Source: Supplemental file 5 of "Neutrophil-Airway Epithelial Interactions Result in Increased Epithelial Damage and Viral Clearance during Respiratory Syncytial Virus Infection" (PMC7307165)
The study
The authors grow primary human nasal epithelial cells from healthy adults to a ciliated state at an air-liquid interface, infect them apically with GFP-tagged RSV A2 or mock infect them for 24 or 72 h, then add human blood neutrophils to the apical side for 1 or 4 h. They examine the epithelium, the virus and the neutrophils.

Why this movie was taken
It is one of eight slow-motion videos (files 1 to 8) of ciliary beating. The file has no individual caption or label, so whether this culture is mock or RSV infected, for how long, and whether neutrophils were added is not known. Single grey-scale transmitted-light view, no fluorescent marker. Cilia were filmed on an inverted microscope with a 20x objective at 37°C, recorded at 198 frames per second; the playback rate and whether all frames were kept are not stated. No clock or scale bar.

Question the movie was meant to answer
Where in the field are cilia moving, and how do they beat in this culture condition?

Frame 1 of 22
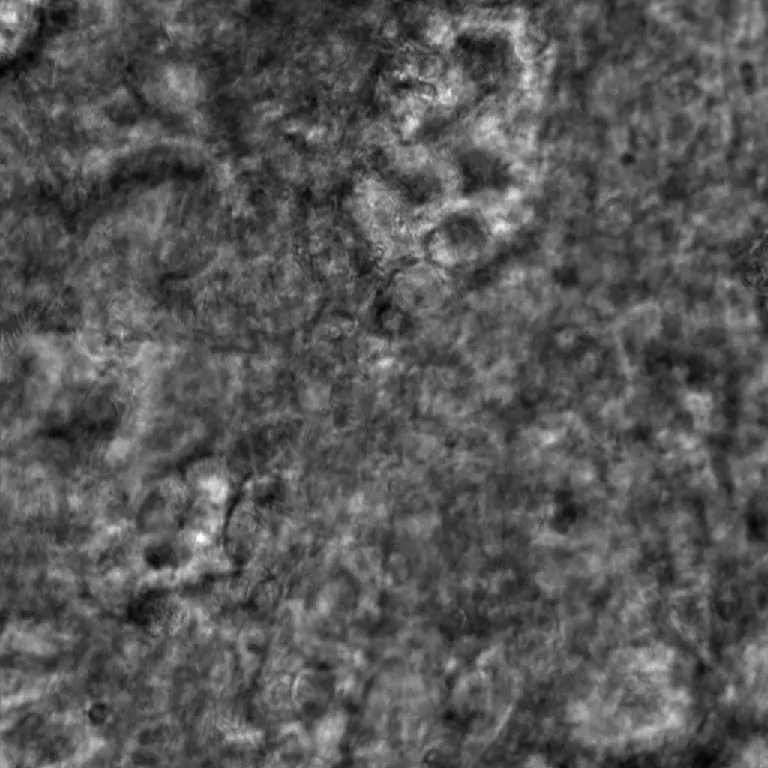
This is a human nasal epithelium grown at an air-liquid interface, viewed through its depth. In such cultures, multiciliated cells share the surface with mucus-secreting cells above basal progenitors. Each multiciliated cell carries roughly two hundred motile cilia, in which ATP-driven dynein arms slide neighbouring microtubule doublets and bend the shaft, giving a fast power stroke and a slower recovery stroke, typically around ten or more per second at 37°C. Coordinated beating moves mucus and trapped particles along the airway. RSV infects mainly the ciliated cells, and neutrophils could add damage through proteases and oxidants, so the recording asks which cells still beat and how; this culture's treatment is unknown.

The sheet is continuous but uneven. Most of the field is a finely mottled, crowded apical surface with few clear cell borders, while two clusters of rounded, refractile bodies stand out from it. These are probably swollen or shedding epithelial cells, perhaps with mucus; adherent neutrophils are possible, but shape alone cannot identify them. A finely striated fringe caps one body in the lower cluster, consistent with a ciliary tuft seen side-on. Because single cilia are barely resolved and contrast comes only from refraction, a still frame cannot say whether any are beating.

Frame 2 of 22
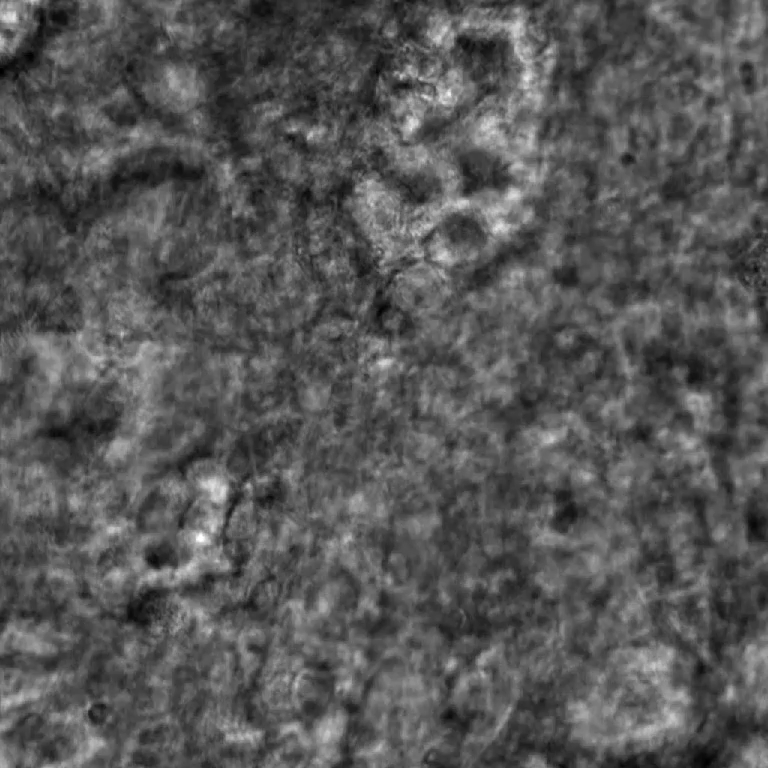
Cilia are probably moving here, because the fine structure at the apical surface changes while the cells beneath stay put. In the lower cluster the rounded bodies and their bright spot hold position, yet the dark curved edge beside the brightest body changes shape and the thin streaks around it are rearranged. The rim of the lower round body in the upper cluster and a finely stippled patch at the far margin of the sheet change as strongly. Drift or refocusing would alter the whole field together, but the dark centre of one body in the upper cluster and the far corner of the sheet hardly change, so cilia sweeping over anchored cells fit better.

The striated cap keeps its outline, but the striations inside it are rearranged, as expected if it is a tuft of cilia at a new bend. Two frames with an unknown interval cannot give stroke direction, frequency or coordination, and the first frames also lose some fine detail to compression.

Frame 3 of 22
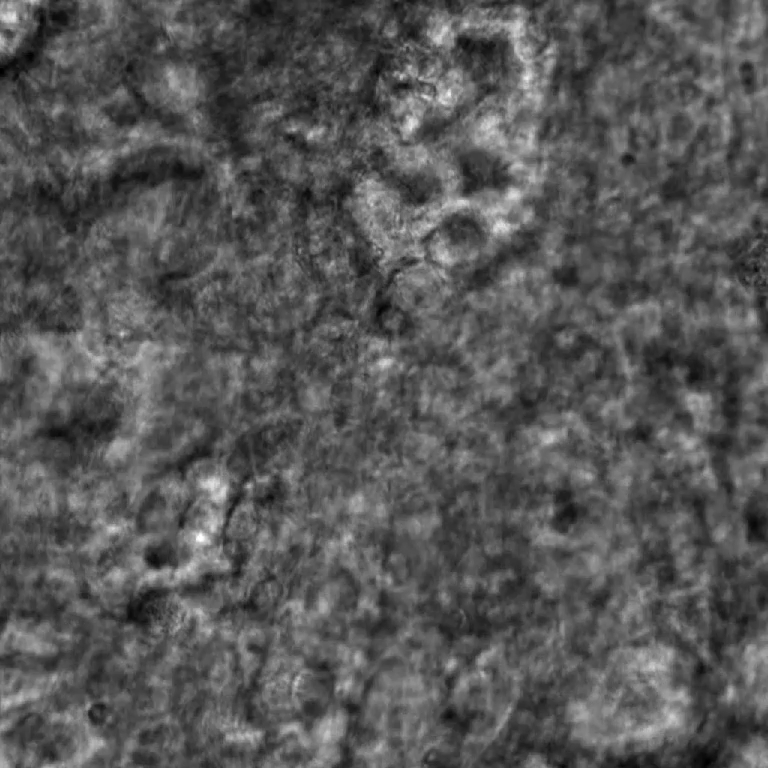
Cilia go on changing bend above an anchored epithelium, most strongly at the two clusters. The bright body under the striated cap, the dark curved edge beside it and the margin of the lower round body in the upper cluster all change, while the cells holding them keep their places. The sheet beside the upper cluster also flickers, with its small dark bodies fixed and the faint grain between them rearranged, but less than the clusters do. The dark centre of one round body in the upper cluster stays almost constant. Compression would not by itself pick out some cell-sized areas and spare others of similar texture, so ciliary movement is probable in the changing areas.

Change at the margins of rounded bodies does not mean that those bodies move, because cilia on them or on neighbouring cells can bend the light there. No rounded cell detaches or crawls, which over so short an interval says little about whether any are neutrophils. Three frames cannot yet show whether the movement is rhythmic.

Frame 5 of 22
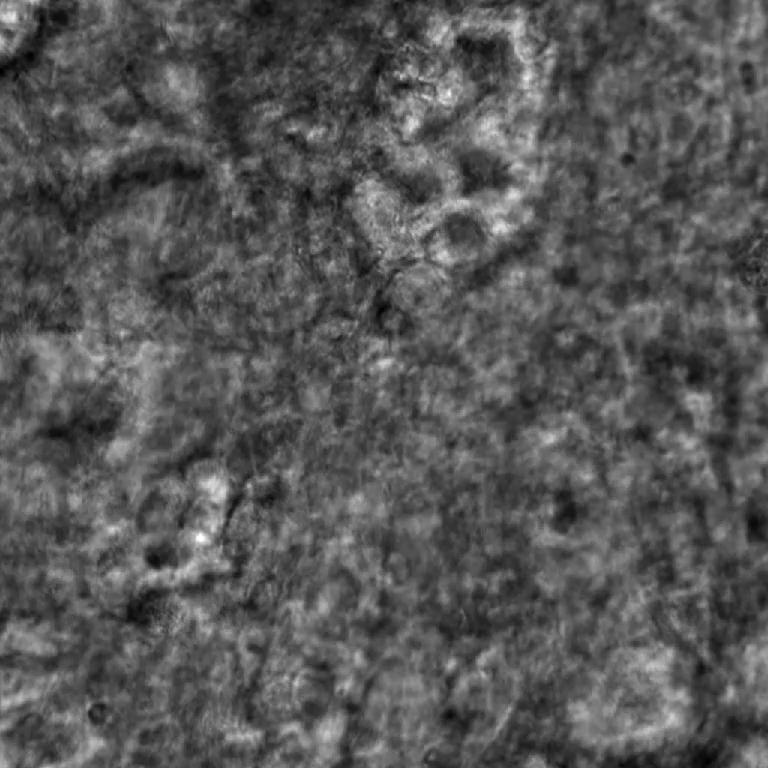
The cilia show a first sign of rhythm. In the active areas, the surface now looks more like frame 2 than like frame 3, so its fine structure has moved away from one state and come back towards it. A bend that goes out and returns is what a beating cilium produces, whereas drift, slow refocusing or accumulating compression would make each frame less like the ones before it. Quiet parts of the sheet behave in just that slow, one-way manner.

The change since frame 3 is not confined to fine grain. The bright body beneath the striated cap, the cap itself, the dark curved edge and the rim of the lower round body in the upper cluster are all rearranged over cells that stay anchored, and the thin bright arc on a rounded cell below the clusters becomes fainter. One return is too little to give a beat frequency, and the treatment cannot be inferred.

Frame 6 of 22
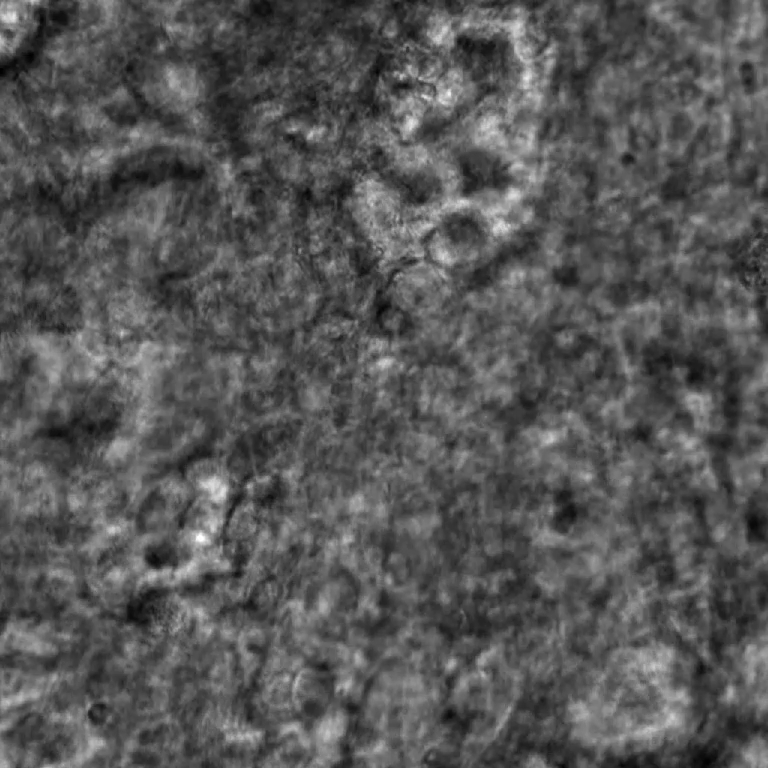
The cilia repeat the return, so the flicker is now better read as beating. The active surface at frame 6 resembles frame 3 more than the frame just before it, as frame 5 resembled frame 2. The thin bright arc on the rounded cell below the clusters fits this rhythm: it had faded and now partly recovers while the cell stays in place, as it would if cilia bent out over that cell and back.

The margin of the lower round body and the bright patch at the top of the upper cluster change too, without the bodies moving, while the dark centre of another body stays nearly constant. Mucus rocked by cilia could carry the same rhythm, but it would still need beating cilia beneath or beside it. No cell sheds or crawls, and nothing here separates healthy from infected cilia.

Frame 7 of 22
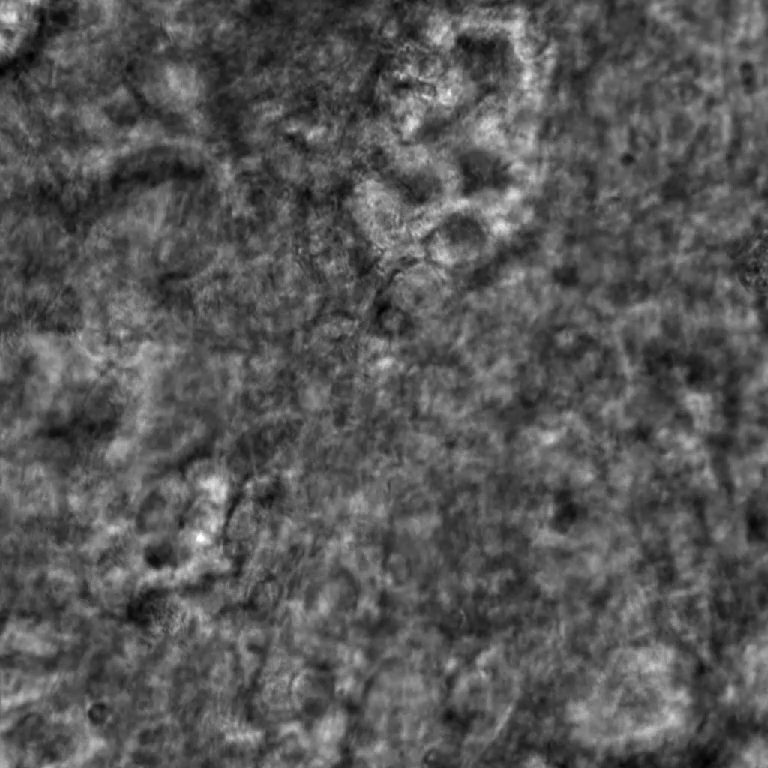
Cilia beside the lower cluster probably lie bent in a similar direction, because a set of fine, roughly parallel oblique streaks becomes more distinct there while the bright body, its bright spot and the dark pit stay put. The streaks are back near their state at frame 4, so they take part in the rhythm seen across the active surface, which again resembles its state three frames earlier more than the previous frame. Human respiratory cilia beat forwards and backwards within one plane (PMC3555703), so aligned shafts can share an axis, although a streak direction in one frame does not give the direction of the power stroke.

The striated cap also changes, its inner striations shifting while its outline holds, and the margin of the lower round body in the upper cluster is rearranged. Movement is therefore not limited to the streaks. Strands of mucus pulled by the same cilia could look similar.

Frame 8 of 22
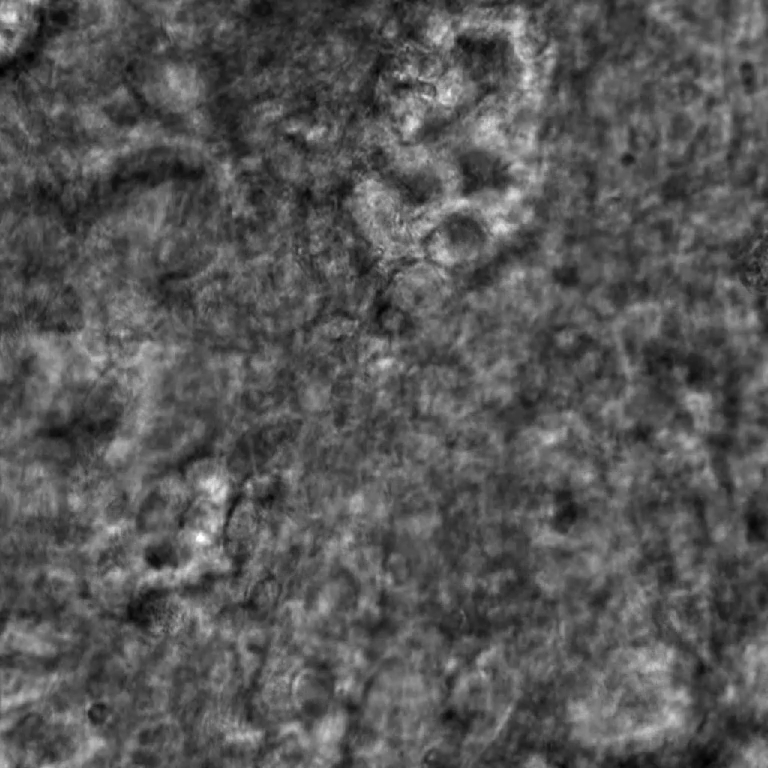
Cilia beside the lower cluster pass into the opposite part of their cycle. The oblique streaks, distinct a moment ago, weaken while the bright body and dark pit hold still, and they return to their state at frame 5, three frames earlier. The striated cap runs more slowly: its pattern is now back to where it was at frame 4, about four frames for one cycle. Neighbouring patches with different rhythms suggest that each ciliated cell keeps its own beat, although one cycle gives only a rough period.

A small, finely stippled patch at the margin of the sheet beyond the upper cluster is also rearranged, although nearby dark bodies stay put. It could be a ciliary tuft seen end-on. The sheet between changes less, but still several times more than its quiet corner, so beating is patchy. Non-ciliated cells and cilia out of focus would look quiet, so patchiness does not indicate infection.

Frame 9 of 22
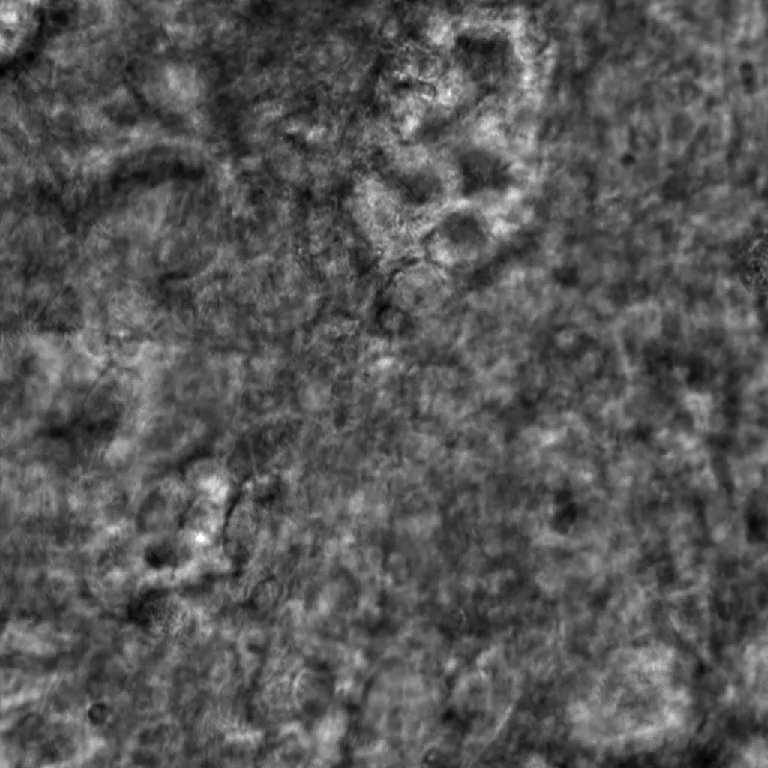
The cilia now show a repeating beat of about three frames over much of the surface. Frame 9 again resembles the frame three before it more than its immediate neighbour, as every frame since frame 5 has done. The dark curved edge beside the lower cluster and the top and margin of the upper cluster change most, while the round bodies and their dark centres stay put.

The rhythm also bears on time. If every recorded frame had been kept, three frames per beat would mean more than sixty beats per second, several times faster than airway cilia. The same laboratory measured about 13 to 15 per second in RSV-infected nasal cultures at the same camera speed (PMC7406857). Recorded frames were therefore probably skipped, roughly three out of four if these cilia beat at that rate. The number of frames per beat is measurable, but beats per second are not, and skipping could also disguise a faster beat as a slower one.

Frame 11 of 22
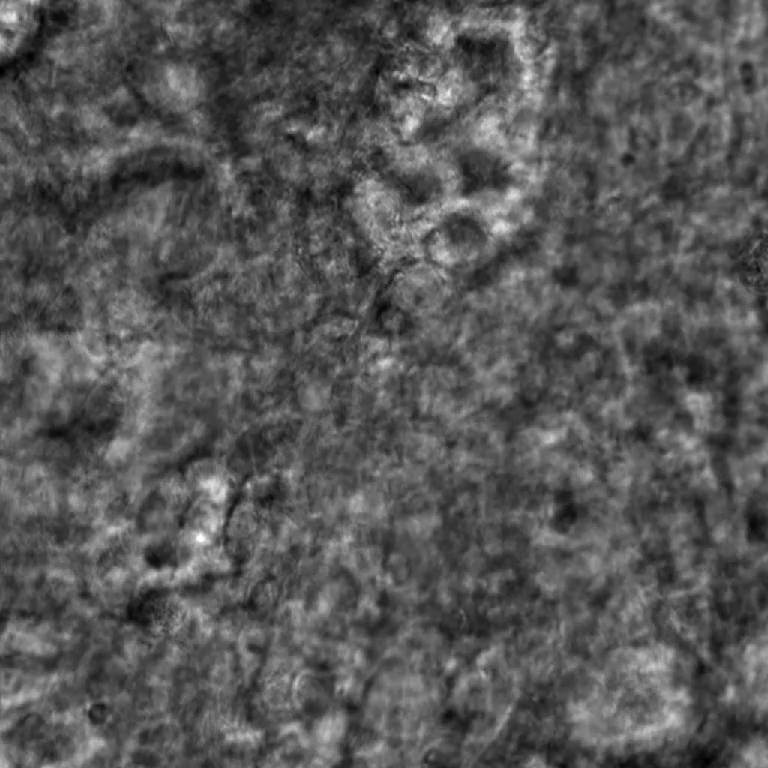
Cilia around the lower cluster have moved through roughly two thirds of a beat since the last view, and the surface has changed accordingly. The bright body beneath the striated cap, the dark curved edge and the oblique streaks beyond it all differ, while the bright spot and the dark pit stay anchored. The streaks are close to their state three frames earlier, so this is another pass of the same cycle and not a new event. A settled mucus strand would not repeat in this way, and a mucus film could do so only if cilia were driving it.

The small rounded outline beyond the dark edge is rearranged but remains recognisable, so no cell there has moved or rounded up. The striated cap changes within a fixed outline, and the dark centre of one upper-cluster body stays quiet. The evidence now favours ciliary beating here, without the direction of the power stroke.

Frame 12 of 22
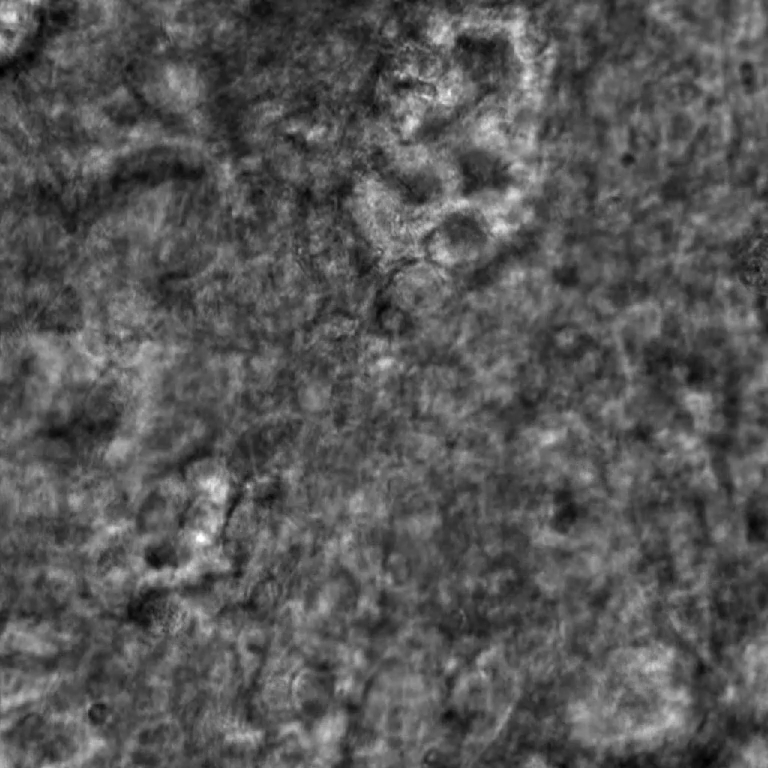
The striated cap behaves like a motile ciliary tuft. Its pattern is now back to its state at frames 4 and 8, having passed through the opposite state between them, so it repeats about every four frames while its outline holds. This supports reading the capped body as a ciliated epithelial cell and not an adherent neutrophil, although cilia of a neighbouring cell crossing above it could give the same rhythm.

Elsewhere beside the lower cluster, the dark curved edge and the small rounded outline beyond it change again while the bright spot and dark pit hold position. Cilia partway through a bend would alter how light refracts at the cell margin in this way. The top and lower margin of the upper cluster also keep changing, but the broad dark arc farther across the sheet hardly does. Beating is thus local, and different patches run at slightly different rhythms, about three frames in some and four in others.

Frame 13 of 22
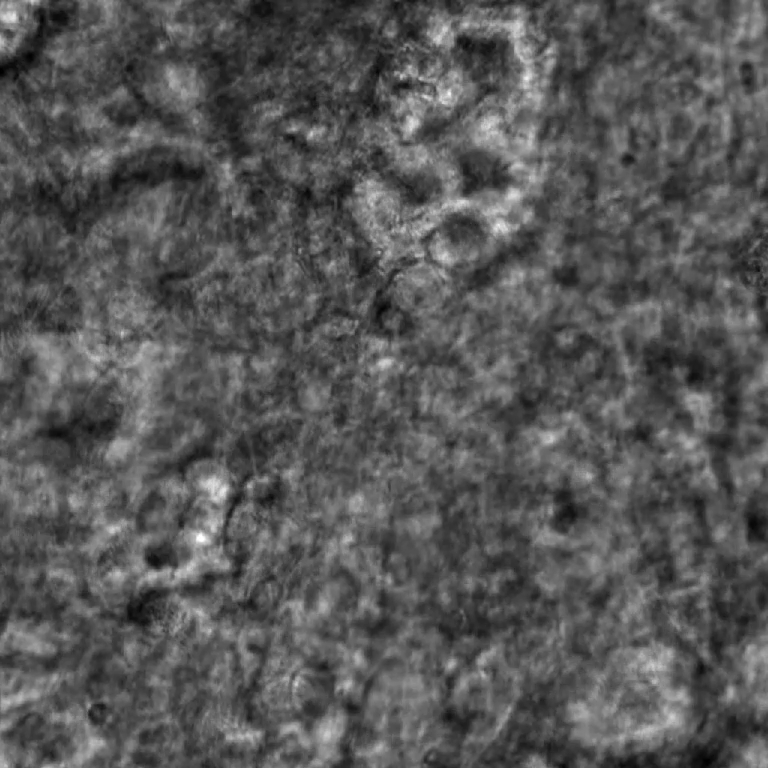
Cilia beside the lower cluster bring their oblique streaks back to the state of frames 7 and 10, so this patch still repeats about every three frames. The dark curved edge next to it changes even more, while the bright body's position, the bright spot and the dark pit hold. A beat that keeps returning to the same place over an anchored cell is what a planar ciliary stroke would produce.

At the dark, leaf-shaped patch above the cluster, a thin, nearly straight line stands out, but it has been there since the first frame at the same place and angle. It is therefore not a cilium swinging into a new bend. A stretched mucus strand, a cell edge or a stiff, non-beating cilium fits better, while the grain around it flickers weakly. The upper cluster keeps its round bodies, with movement at its margins and not in the dark centre of one of them.

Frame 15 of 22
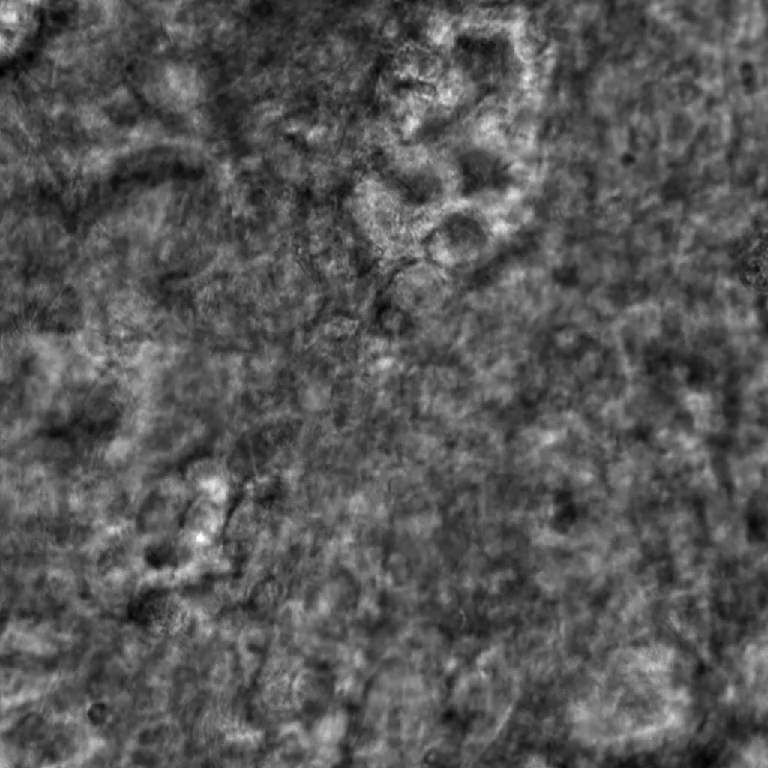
The cilia on the capped body and those beside it now show their different rhythms clearly. The bright body beneath the striated cap goes from one extreme of its pattern to the other, as expected after two frames of a four-frame beat, and the dark curved edge changes strongly. The oblique streaks, on a beat of about three frames, soften on their way through the next cycle. The bright spot and dark pit stay in place, so cilia change over anchored cells. Cells a short distance apart are thus not beating in step. Loss of step can occur in any culture and is not by itself a sign of infection.

The thin, nearly straight line at the leaf-shaped patch keeps its place and angle while the surface around it flickers, which fits a mucus strand, a cell edge or a stiff cilium. The round bodies of the upper cluster also stay put, with change continuing along their margins.

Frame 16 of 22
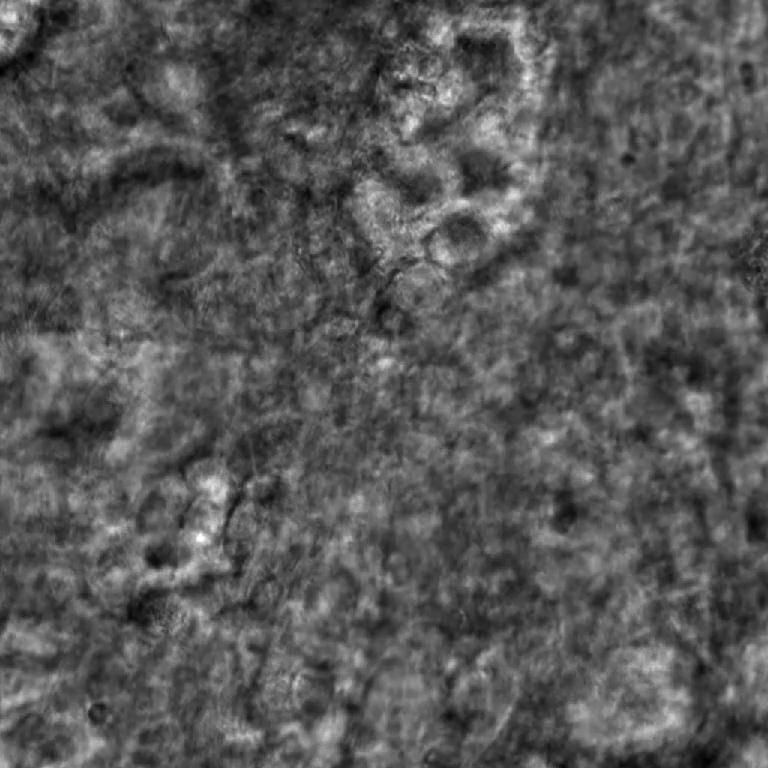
Cilia beside the lower cluster strengthen their oblique streaks again, as they did at frame 13, three frames earlier. The cells beneath stay anchored. The small rounded outline beyond the dark curved edge changes in detail but does not lose its contrast, so the streaks are better read as shafts passing across it than as a sheet hiding it. Mucus moved by the same cilia could add to the pattern.

The thin straight line at the leaf-shaped patch keeps its position and angle for another frame, which further supports a fixed strand, a cell edge or a non-beating cilium. The striated cap is at the same part of its cycle as at frame 12, four frames earlier, so it goes on beating within a fixed outline. The dark centre of one upper-cluster body stays quiet. Quiet areas could be non-ciliated or out of focus, so they do not indicate infection or neutrophil damage.

